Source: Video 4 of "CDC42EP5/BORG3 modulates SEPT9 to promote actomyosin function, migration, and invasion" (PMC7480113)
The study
The authors study Cdc42ep5, a Borg-family protein that binds septins, in cultured melanoma cells and in mice, and test its part in the actomyosin cytoskeleton, cell-matrix adhesion, migration and invasion.

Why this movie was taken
It is part of the work on cell-matrix adhesions in 2D culture. 690.cl2 mouse melanoma cells stably expressing GFP-Paxillin (gray; Paxillin is a scaffold protein of focal complexes and focal adhesions) were seeded on glass and filmed by TIRF microscopy, which shows the cell surface close to the glass. Left: control siRNA (siCtr). Right: Cdc42ep5 siRNA (siEP5). Top: time-lapse. Bottom: motion analysis images of the same areas, overlaying time points in colour from blue (early) through green to red (late); places that stay the same should appear white, and separate colours mean change of position. The bar reads t=0 to t=22, probably frame numbers. One frame every 30 s, 10 min total. No scale bar is given.

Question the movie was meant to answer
How do Paxillin-marked adhesions behave over time in cells with and without Cdc42ep5 knockdown?

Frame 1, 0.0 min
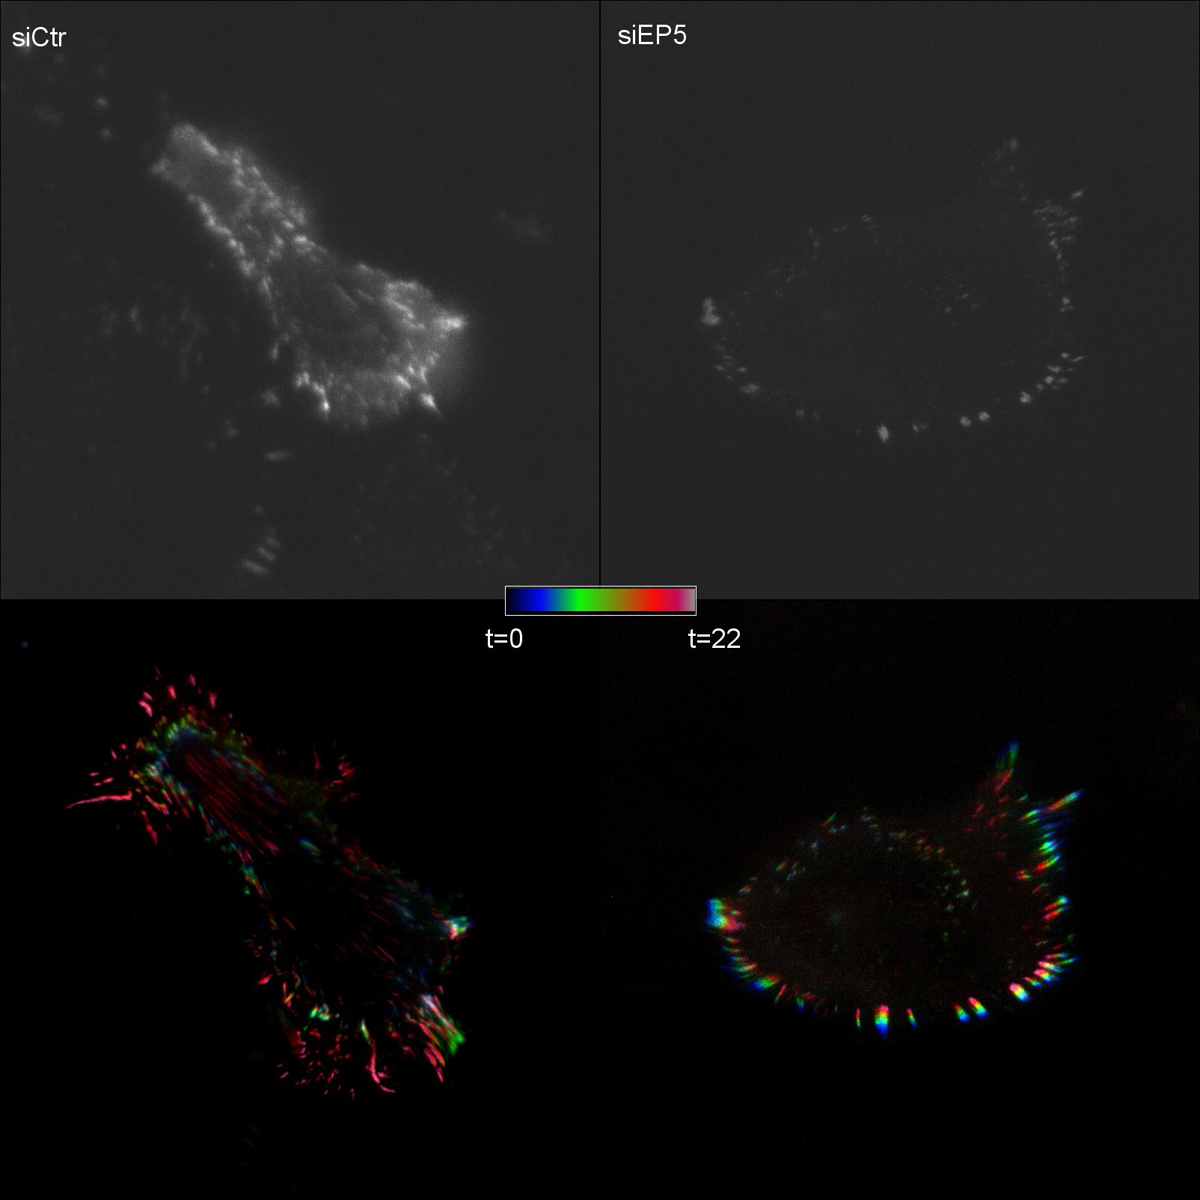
These melanoma cells hold the glass through integrins, whose tails recruit Paxillin, talin and other scaffold proteins that link to actin. In migrating cells generally, small focal complexes form behind a protruding edge, then either disassemble or, as myosin II pulls on their actin, mature into elongated focal adhesions that carry traction. Cdc42ep5 binds septins, filaments that can organise actomyosin, so its knockdown tests whether this support is needed for adhesions to form, grow and stay anchored.

At the start, the control cell is elongated and grips along both margins of its narrow arm and broader body, with many Paxillin clusters, some streak-like, and further short streaks under the body. Fainter clusters outside it probably belong to dimmer neighbours. The knockdown cell is broad and rounded, its adhesions mostly small, separate plaques along the periphery, with few beneath the centre. Its weaker signal could simply mean less GFP-Paxillin, so brightness alone says little about adhesion strength.

The motion maps already summarise the whole recording: late control adhesions lie beyond the present ends, suggesting protrusion and new assembly, whereas many peripheral knockdown adhesions trace short inward tracks, suggesting sliding as the edge retracts. The coming frames must show how each pattern arises.

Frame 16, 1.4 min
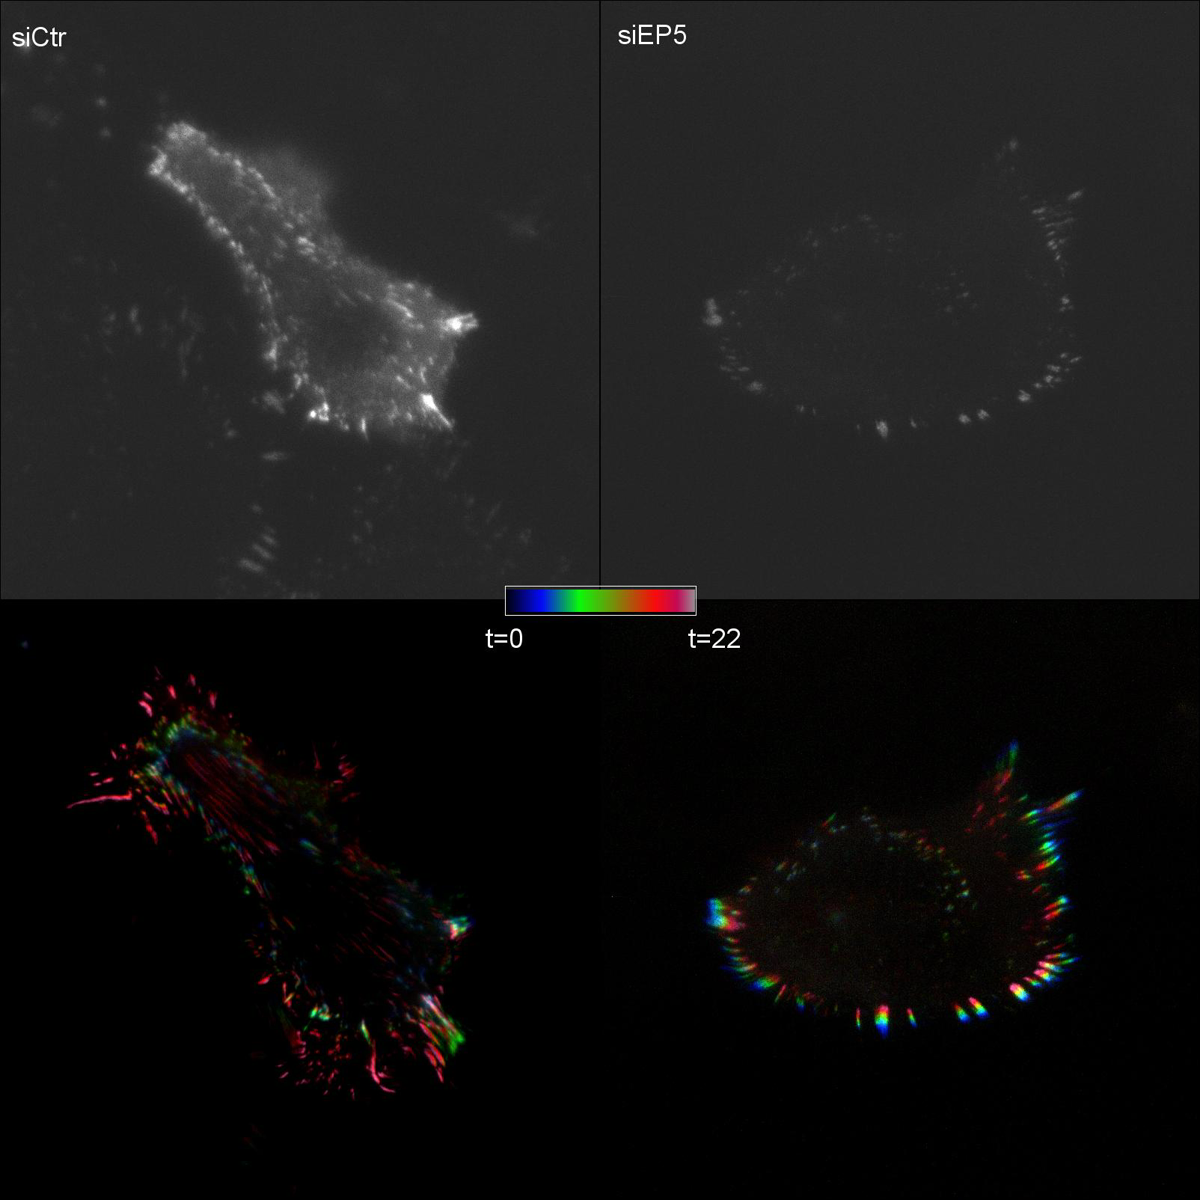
The control cell is concentrating its grip at a few corners of the body and testing new ground elsewhere. At two corners Paxillin accumulates and the adhesions lengthen outward as narrow spikes, while the faint, cluster-free margin between them draws in and becomes concave. Such an edge is expected when contractile actin pulls between firm anchors, so these sites are probably maturing under myosin II load. Paxillin also builds up at the tip of the arm, and short new streaks appear along the lower margin of the body.

Along the arm's flank, smooth bulges swell and subside within about 30 s. After one at the waist fades, another stands on the body's margin, and then a larger one rises back on the arm. They hold diffuse GFP-Paxillin but no clusters, so they have probably not attached. Separate blebs or one ruffle passing along the edge would both look like this in the TIRF zone.

The knockdown cell keeps nearly all its peripheral plaques, with only a slight inward shift, clearest along the lower edge, where the leading plaque moves about 2% of the cell's width. Any sliding is therefore slow, and no new adhesions are evident beyond its margin.

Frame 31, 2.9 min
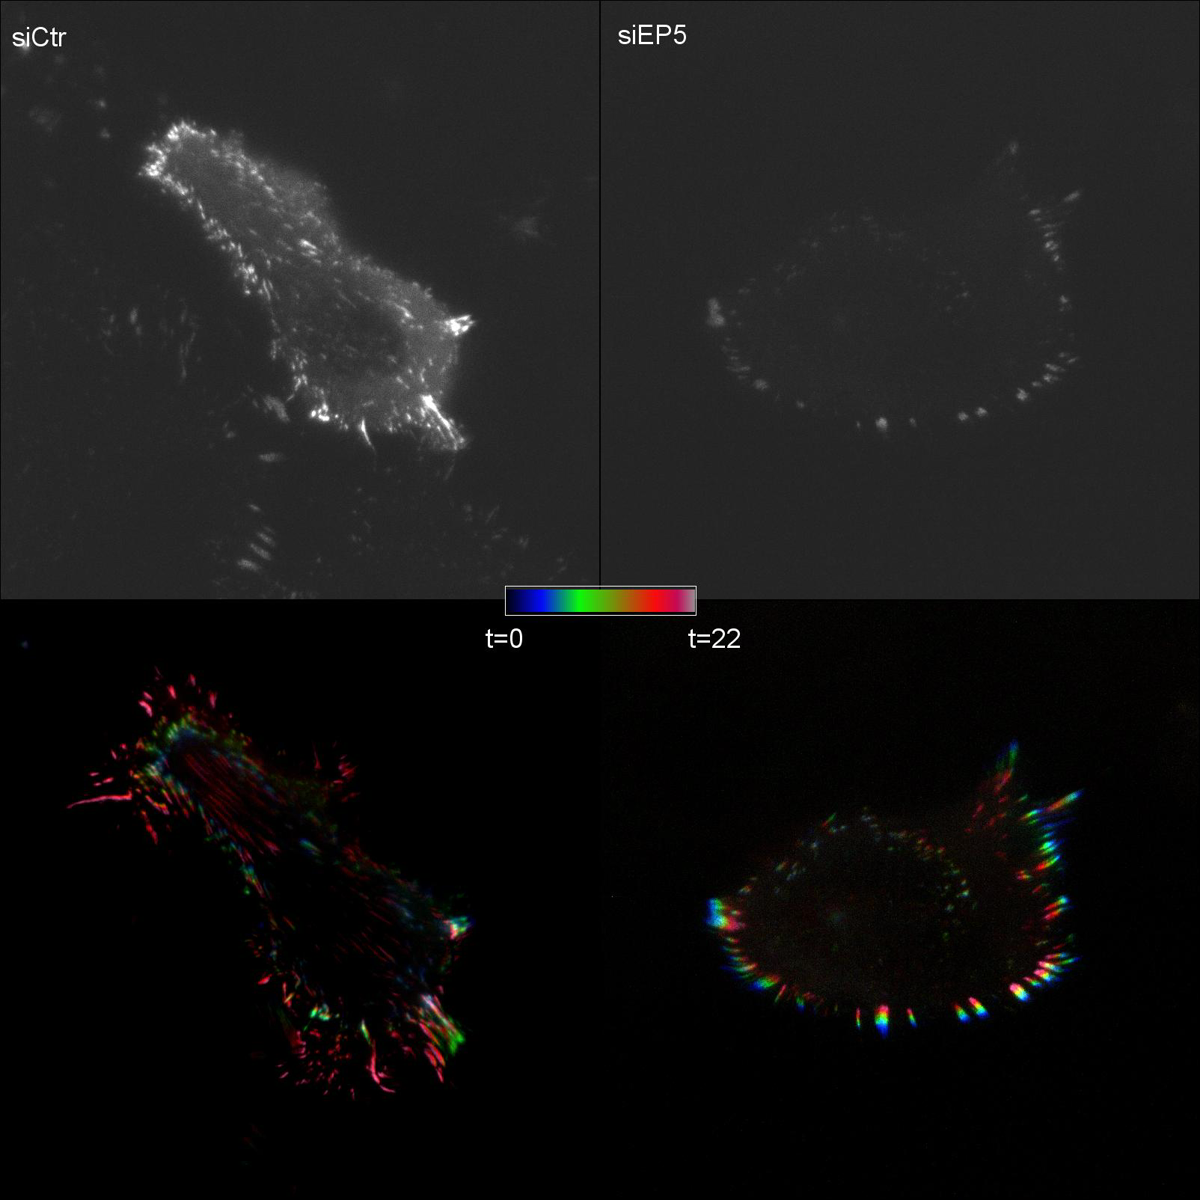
The control cell is now turning its outward reach into grip. At the lower body corner, Paxillin extends along the spike and small new clusters form around its tip; a second spike on the lower margin lengthens within about 30 s and then holds. Adhesions also multiply at the arm tip and along the arm's clearer flank, where a patch pushes slightly outward. This is probably actin-driven protrusion seeding focal complexes, with older sites lengthening along tensed actin.

On the opposite flank, the diffuse bulge appears progressively nearer the body, first at the waist and then on the body's margin, before another swells near its starting place. This repeats the order of the first round, and small puncta now dot parts of the edge it passed, so some of this membrane may attach. A ruffle travelling along the edge explains that order more simply than scattered blebs.

The knockdown cell keeps most of its plaques, many now slightly further inward, with none forming beyond them. Only the cluster of streaks at the base of its upper projection thins out, leaving fewer, brighter contacts. Slow sliding under a retracting edge fits this, probably because these adhesions resist inward pull poorly.

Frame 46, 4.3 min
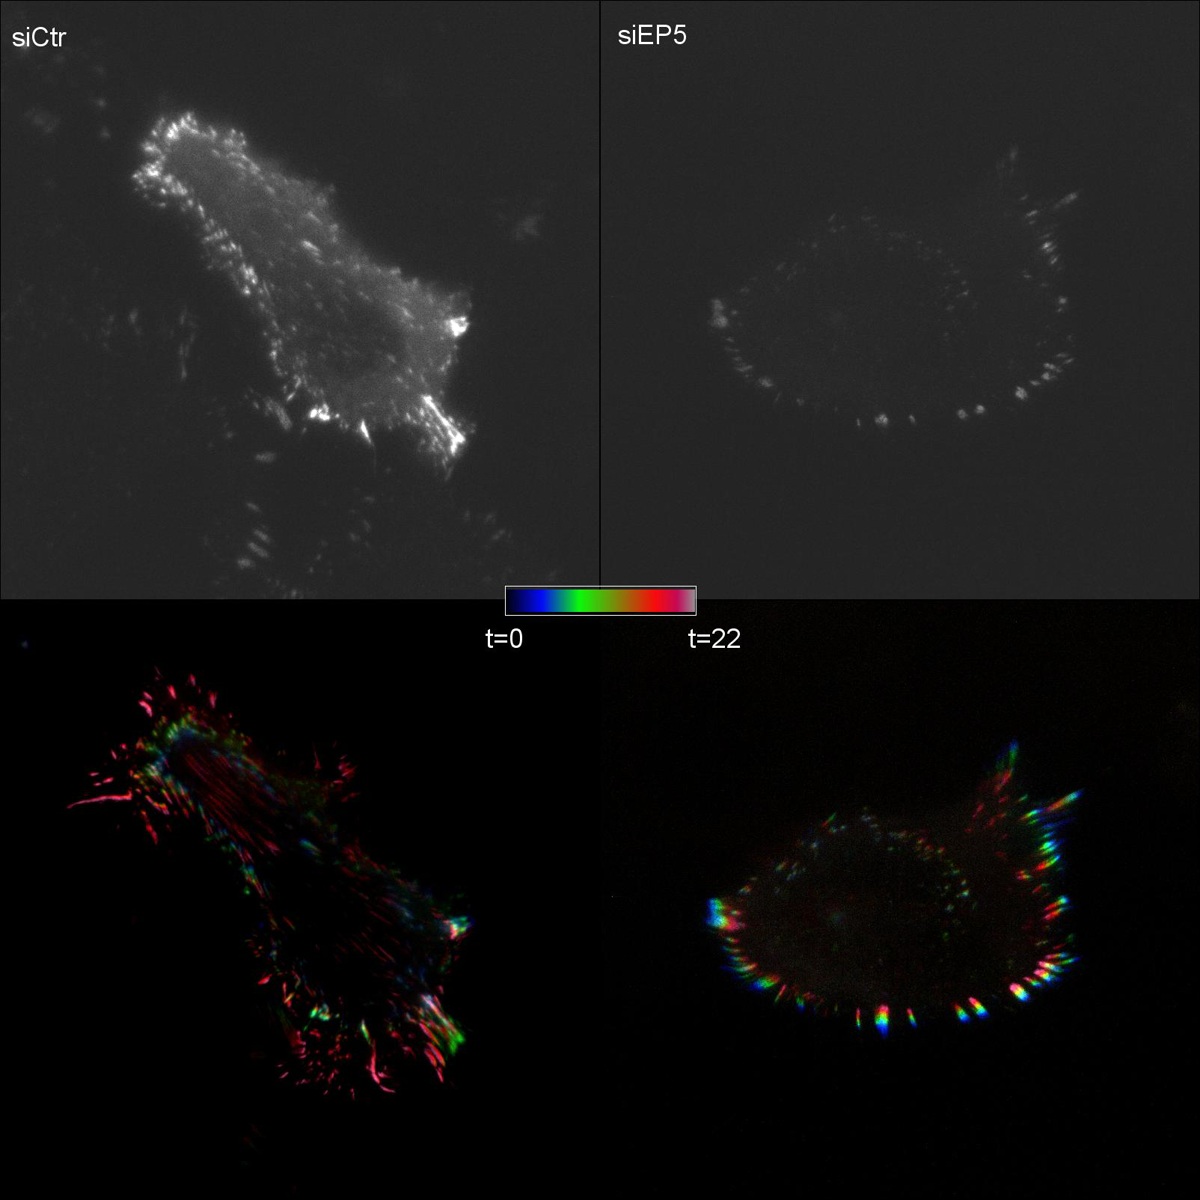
The control cell is now widening its two gripping ends. At the arm tip, new Paxillin clusters form outside the earlier ring, and at the lower body corner small clusters and a faint finger appear around and beyond the spike. The older streaks there stay bright while these form, as expected if protruding actin seeds focal complexes ahead of anchors already under tension. Not every anchor extends: the spike at the other body corner shortens into a compact patch.

The arm's flank repeats its cycle: a smooth bulge reaches the waist about 1.4 min after the previous one, vanishes within about 30 s, and another rises nearer the tip. This one has a ragged edge with small puncta and largely withdraws by the end, so its contacts have probably not matured. That further favours ruffles over blebs.

In the knockdown cell, the plaques at the sides and bottom creep further inward, and the upper projection begins to retreat as its tip adhesion dims. Yet new Paxillin puncta appear behind the rim, in an inner arc that does not slide, and the outermost streak on the retreating side lengthens. Contacts can therefore still form and grow, but inside the margin rather than beyond it. Plaques that last for minutes while moving suggest slipping anchorage more than rapid disassembly.

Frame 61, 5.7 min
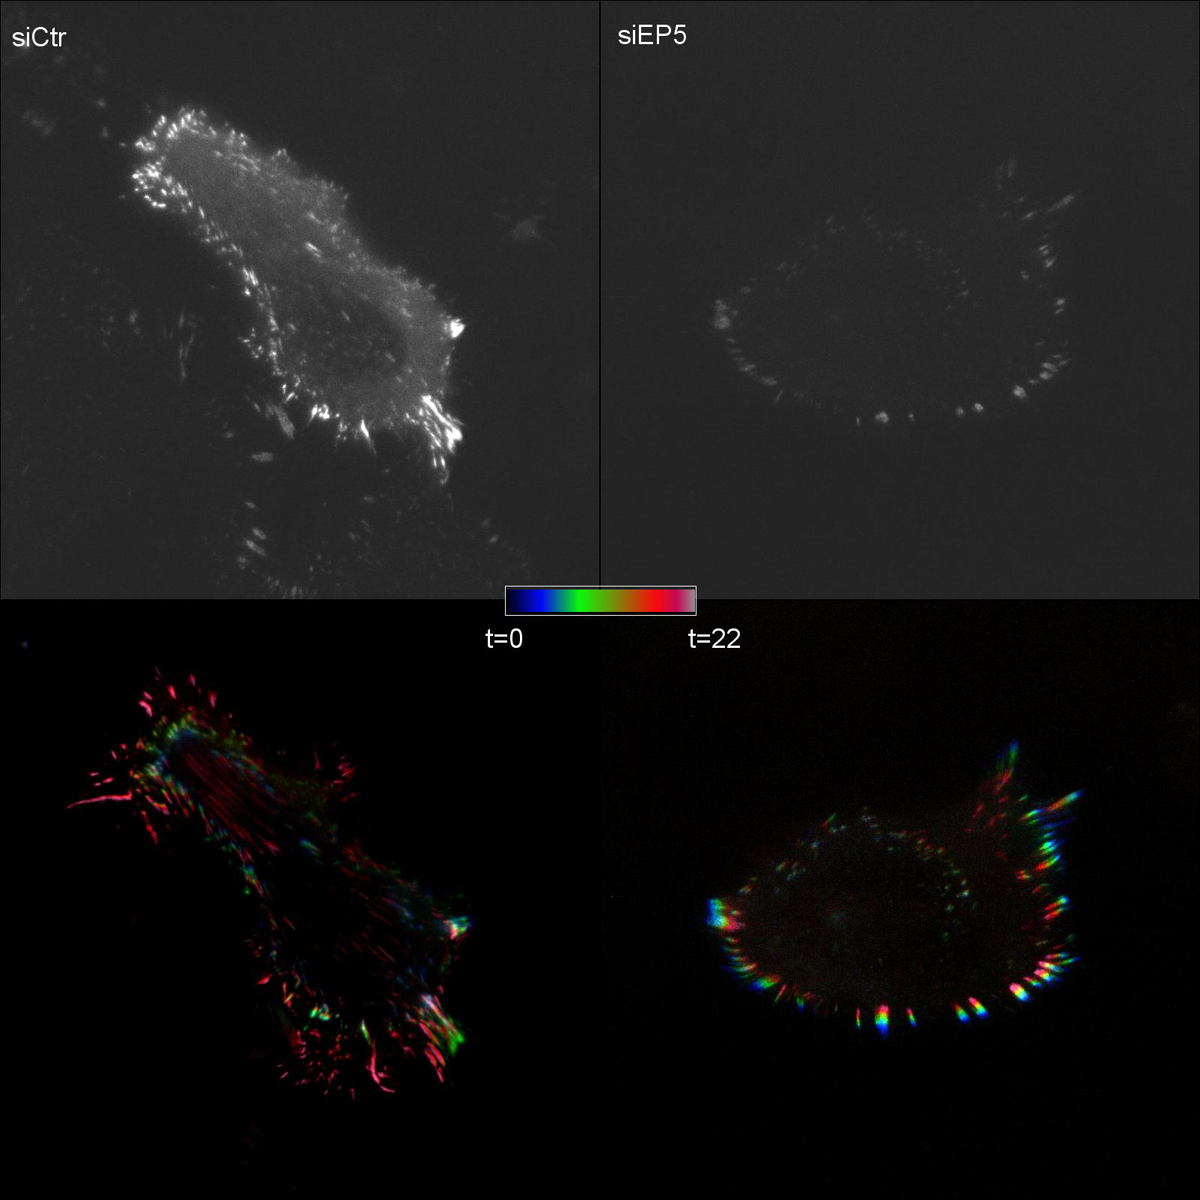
The control cell is now seeding adhesions along margins that had mostly only bulged. On the arm's flank, another smooth bulge spreads over about a minute, but this time its outer edge is lined with Paxillin puncta at the end instead of simply withdrawing. Ruffling membrane has probably engaged integrins there, though whether these contacts last remains to be seen. At the waist on the opposite flank, a cluster of small puncta appears just outside the older adhesions, probably marking a fresh protrusion.

At the lower body corner, small clusters ahead of the bright streaks become short, distinct streaks aligned with them. That fits focal complexes maturing as actin tension reaches them. The other body corner stays a compact patch, so growth remains local.

The knockdown cell's upper projection now retreats at its fastest, and its tip adhesion fades. The plaque at the opposite end dims too, but those along the bottom hold their brightness, so local Paxillin loss fits better than uniform bleaching. Two contacts grow inside the old margin: the outermost streak reaches about twice its starting length, and a new one lengthens along the lower edge. Such elongation can come from inward pull on a contact whose outer end holds. No clear outward assembly replaces the ground the cell gives up.

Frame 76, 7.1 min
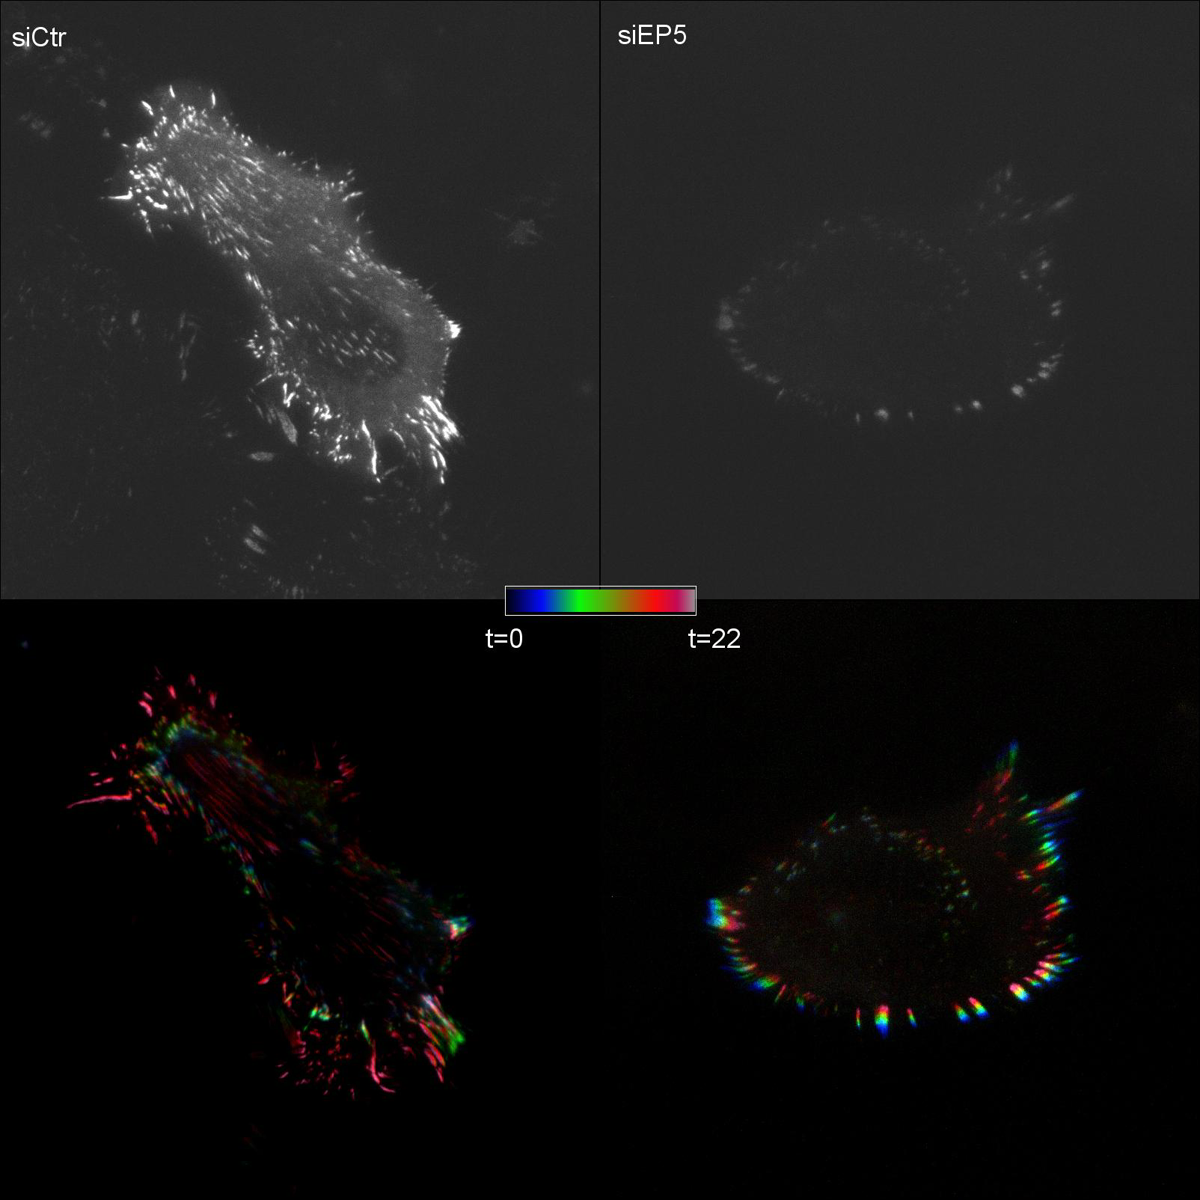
The control cell is now building adhesions across its underside as well as at its rim. Faint marks under the arm and body sharpen by 6.7 min, and by 7.1 min they are many short, parallel Paxillin streaks running roughly along the cell's long axis; the number of resolved contacts rises by about half from 6.2 min. Such rapid, shared alignment suggests integrin sites being reinforced along actin bundles under tension, probably by myosin II. The membrane settling closer to the glass could add signal, but a focus change alone is unlikely, because the neighbours' adhesions do not brighten in step.

The margin advances too: clusters and spikes form beyond the arm tip, and the lower-margin spike lengthens, then brightens, with new clusters beside it. The flank's puncta persist and become short outward spikes, so that ruffle did yield lasting contacts.

The knockdown cell shows no comparable burst, and its peripheral plaques creep slightly inward. A few faint new puncta do appear within its upper projection, whose tip adhesion brightens again as the retreat slows. Assembly is therefore reduced and confined to ground already covered, while the control cell builds both beneath itself and beyond its edge.

